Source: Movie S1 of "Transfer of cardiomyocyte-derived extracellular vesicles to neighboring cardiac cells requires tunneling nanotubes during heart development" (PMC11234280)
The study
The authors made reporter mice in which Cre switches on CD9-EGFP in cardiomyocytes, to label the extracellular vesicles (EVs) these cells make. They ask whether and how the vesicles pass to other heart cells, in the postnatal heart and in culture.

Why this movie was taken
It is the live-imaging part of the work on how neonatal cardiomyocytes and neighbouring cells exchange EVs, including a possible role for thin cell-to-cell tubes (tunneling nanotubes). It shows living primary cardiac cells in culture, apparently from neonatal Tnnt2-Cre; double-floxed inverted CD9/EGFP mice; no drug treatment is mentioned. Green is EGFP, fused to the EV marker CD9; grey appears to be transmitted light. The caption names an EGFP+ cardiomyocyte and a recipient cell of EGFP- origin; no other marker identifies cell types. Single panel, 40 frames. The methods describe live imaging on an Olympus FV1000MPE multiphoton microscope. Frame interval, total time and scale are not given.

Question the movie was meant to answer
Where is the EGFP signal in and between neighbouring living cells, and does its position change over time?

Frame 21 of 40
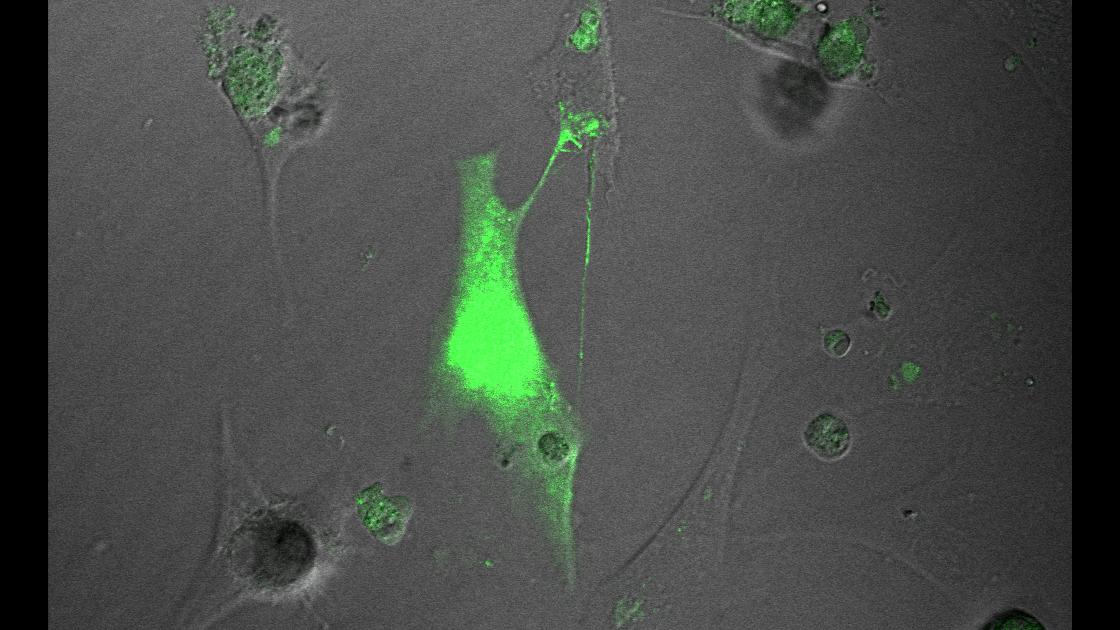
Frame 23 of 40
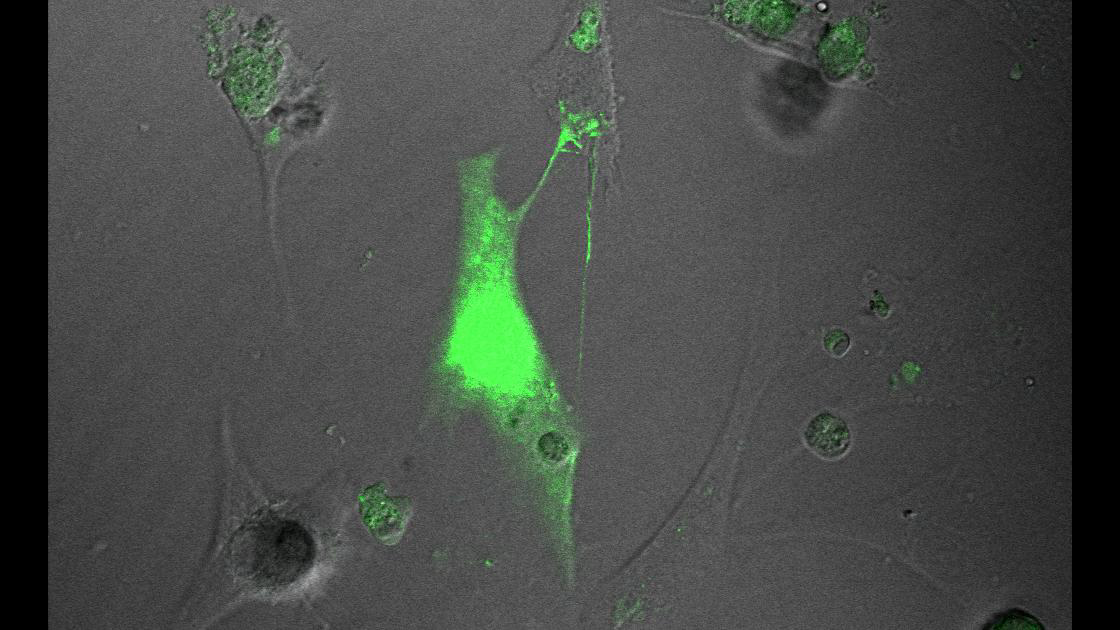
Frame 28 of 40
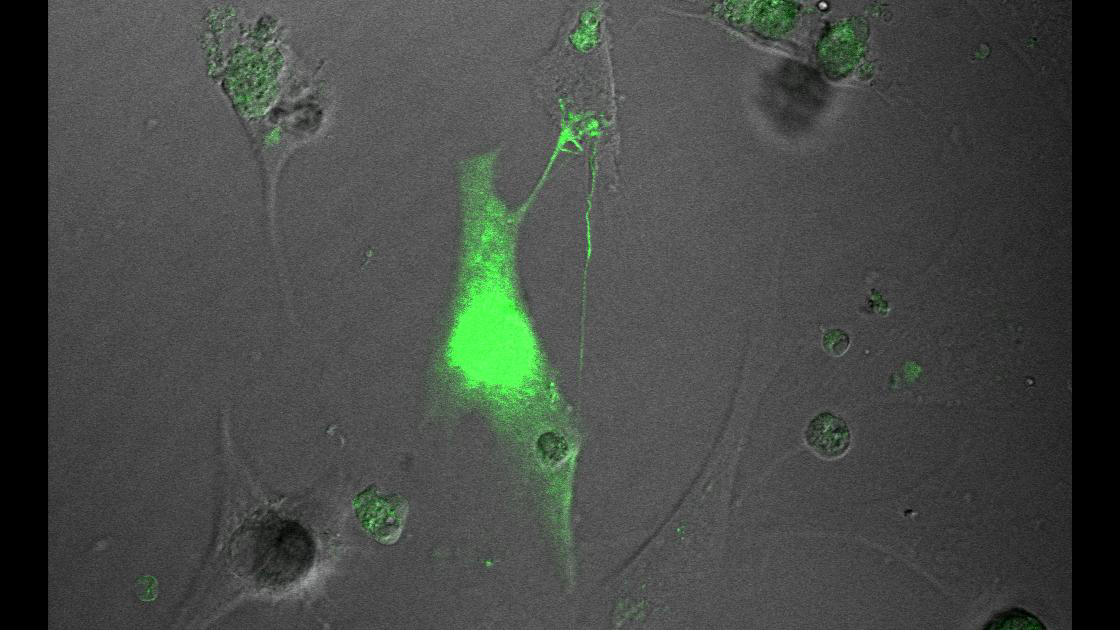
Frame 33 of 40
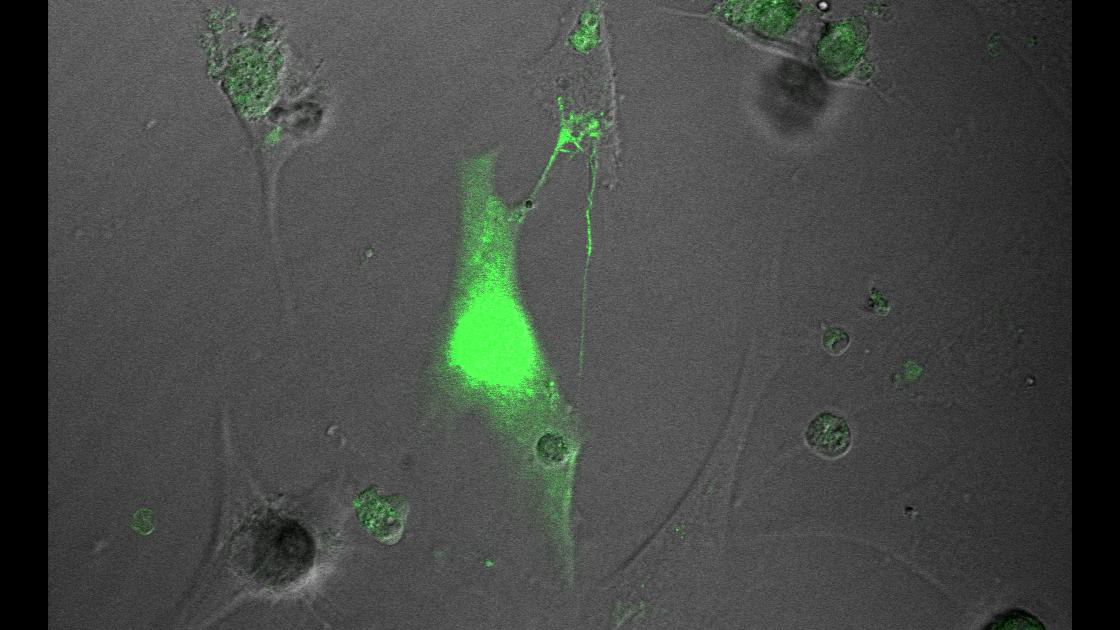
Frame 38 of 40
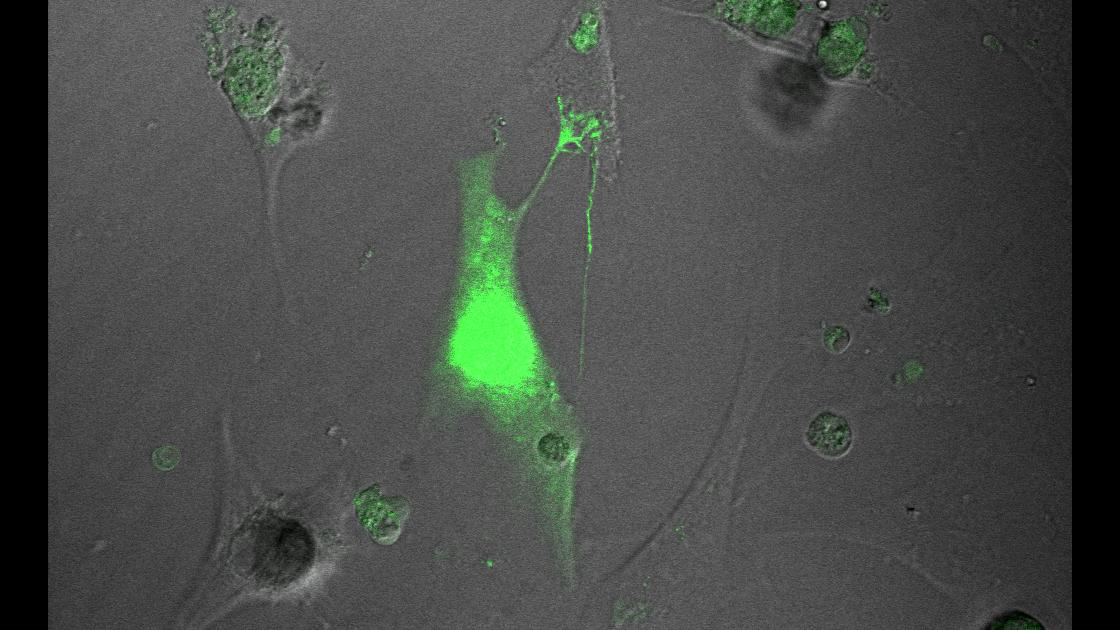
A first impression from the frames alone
An abrupt CD9-EGFP step survives on an apparently continuous thread. Seen: the bright stretch ends sharply, and this edge creeps only slightly toward the neighbour to the end of the movie, while the thin part beyond dims. Established: a mobile membrane protein in one continuous bilayer tends to even out by lateral diffusion. Inference: either two separate tubes lie side by side and do not fuse, or CD9 is held by a scaffold, adhesion or diffusion barrier. If the strands are separate, the thread is a bundle of individual tubes and not one open channel, which matters for any transfer claim. The missing frame interval limits how surprising the step is.

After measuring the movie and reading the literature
A snapped strand leaves a sharp bright edge
In one movie of living heart cells, the lower part of a glowing thread is two strands; one lets go and springs back along the other, leaving a sharp bright-to-dim edge that could be mistaken for cargo moving through a tube.

Stated first: this is one event on one thread in one movie, without time, scale or electron microscopy, so separate membranes cannot be proved here.

The step is real. From frame 12 to 40, in 29 of 29 frames, a bright stretch ends abruptly on a dim thread, about eight- to ten-fold late in the movie. The edge is a few pixels wide except in frames 17-20, and creeps 26 px toward the neighbour, slowing, against 1-3 px of scene drift.

Its origin lies before the frames the reader chose. In 11 of 11 frames from 1 to 11 the lower thread is a fork of two strands; afterwards 23 of 29 frames fit one strand better, and the six exceptions are weak. Within one interval the left strand is gone and a round bulb sits on the trunk above the old fork. Trunk signal below the bulb halves, from 159 to 71, close to the surviving strand alone at 77. Light lost below largely reappears above (9,300 lost, 7,200 gained), and the bleach-corrected thread total is unchanged across the event.

So one strand let go and recoiled; the step is its free end lying along the other. A diffusion barrier is not needed to create the step. The reader's alternative of separate, unfused tubes is favoured over about rows 250-300, but a sliding fused junction remains possible (0.15), because the trunk higher up is unevenly bright and does not visibly narrow. Cause of release, and which cell made the strand, are untested.

Some measurements went against my first reading. The thin strand and its knot dim more than the average of other green regions, so bleaching is not the whole story. After bleach correction, signal at the recipient junction rises gradually by 7-38%, depending on region and reference, with no jump at the release. Slow transfer is therefore neither shown nor excluded.

The source paper uses this movie to confirm that EGFP 'travelled inside and along' the tube. The conspicuous brightening on this thread is better explained by recoil, so by itself it is not evidence of cargo transport. This does not touch the paper's co-culture and flow data, or the thicker thread. None of the five figures, all viewed, nor the supplement plots or mentions the event.

Nearest known is cryo-EM of neuronal nanotube bundles with free tips; TNT breakage and a role for CD9 are also known. What is left as new is a single live example in cardiac cells.

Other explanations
1. One fused Y-shaped tube whose detached arm slid along as a membrane bulb: 0.15. For: bulb at f12; edge widens in f17-20. Against: fluid membrane should spread, yet the edge sharpens again and persists; signal below matches one strand.

2. One continuous tube with a CD9 scaffold or diffusion barrier and no recoil: 0.03. Against: does not predict the vanished branch, bulb or halved trunk. A scaffold within the recoiled strand is not excluded.

3. EGFP cargo moving in the lumen as the cause of the step: 0.03. Against: branch loss and trunk loss coincide with the upstream gain, and the bleach-corrected total is unchanged across the event (1.01). A separate slow flow toward the junction is NOT excluded: bleach-corrected junction signal drifts up 7-38% depending on region and reference.

4. Focus, drift, compression or bleaching as the cause of the step: 0.02. Drift small; bleaching smooth; the neighbouring strand and knot remain visible.

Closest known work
PMC6341166 (opened, passages), nearest: neuronal TNTs are bundles of 2-11 individual tubes with extending or retracting tips, from cryo-EM; retraction is inferred from still images. Same: side-by-side strands and a free tip. New here: a live release and recoil, in cardiac cells with CD9-EGFP, n = 1 and without EM.

PMC11383530 (opened, passages): CD9 antibody lengthens TNT life; breakage filmed; CD9 proposed to stabilise contacts between individual tubes. Same: CD9, breakage. Different: no recoil of one strand along another in the passages read.

PMC5478281 (opened, passages): axon shafts zipper and unzipper. Same: Y of two separate fibres. Different: axons, no snapped partner in the passages read.

PMC9806176 (opened, passages): beads pull Y-shaped tethers from TNTs. Same geometry; different: imposed pulling.

PMC5833423 (not opened, abstract only): mitochondria moving in nanotubes between cardiomyocytes and myofibroblasts.

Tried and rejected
Withdrawn after checking: (1) 'no gain at the junction' - raw signal is flat or slightly down, but bleach-corrected it rises 7-38% depending on region and reference; (2) 'dimming is mostly bleaching' - the thin strand and knot dim more than the mean reference; (3) 'two strands along the whole trunk' - upstream brightness too uneven; (4) width 4-6 px throughout - f17-20 are 10-14 px. Failed: sigmoid edge fit on rows 275-350, window below the edge, discarded. Edge values before f12 are noise. One call crashed after printing usable values. Ten searches were used; no live recoil of one strand along another in a TNT bundle was seen among the titles and abstracts returned, which is not proof of absence.

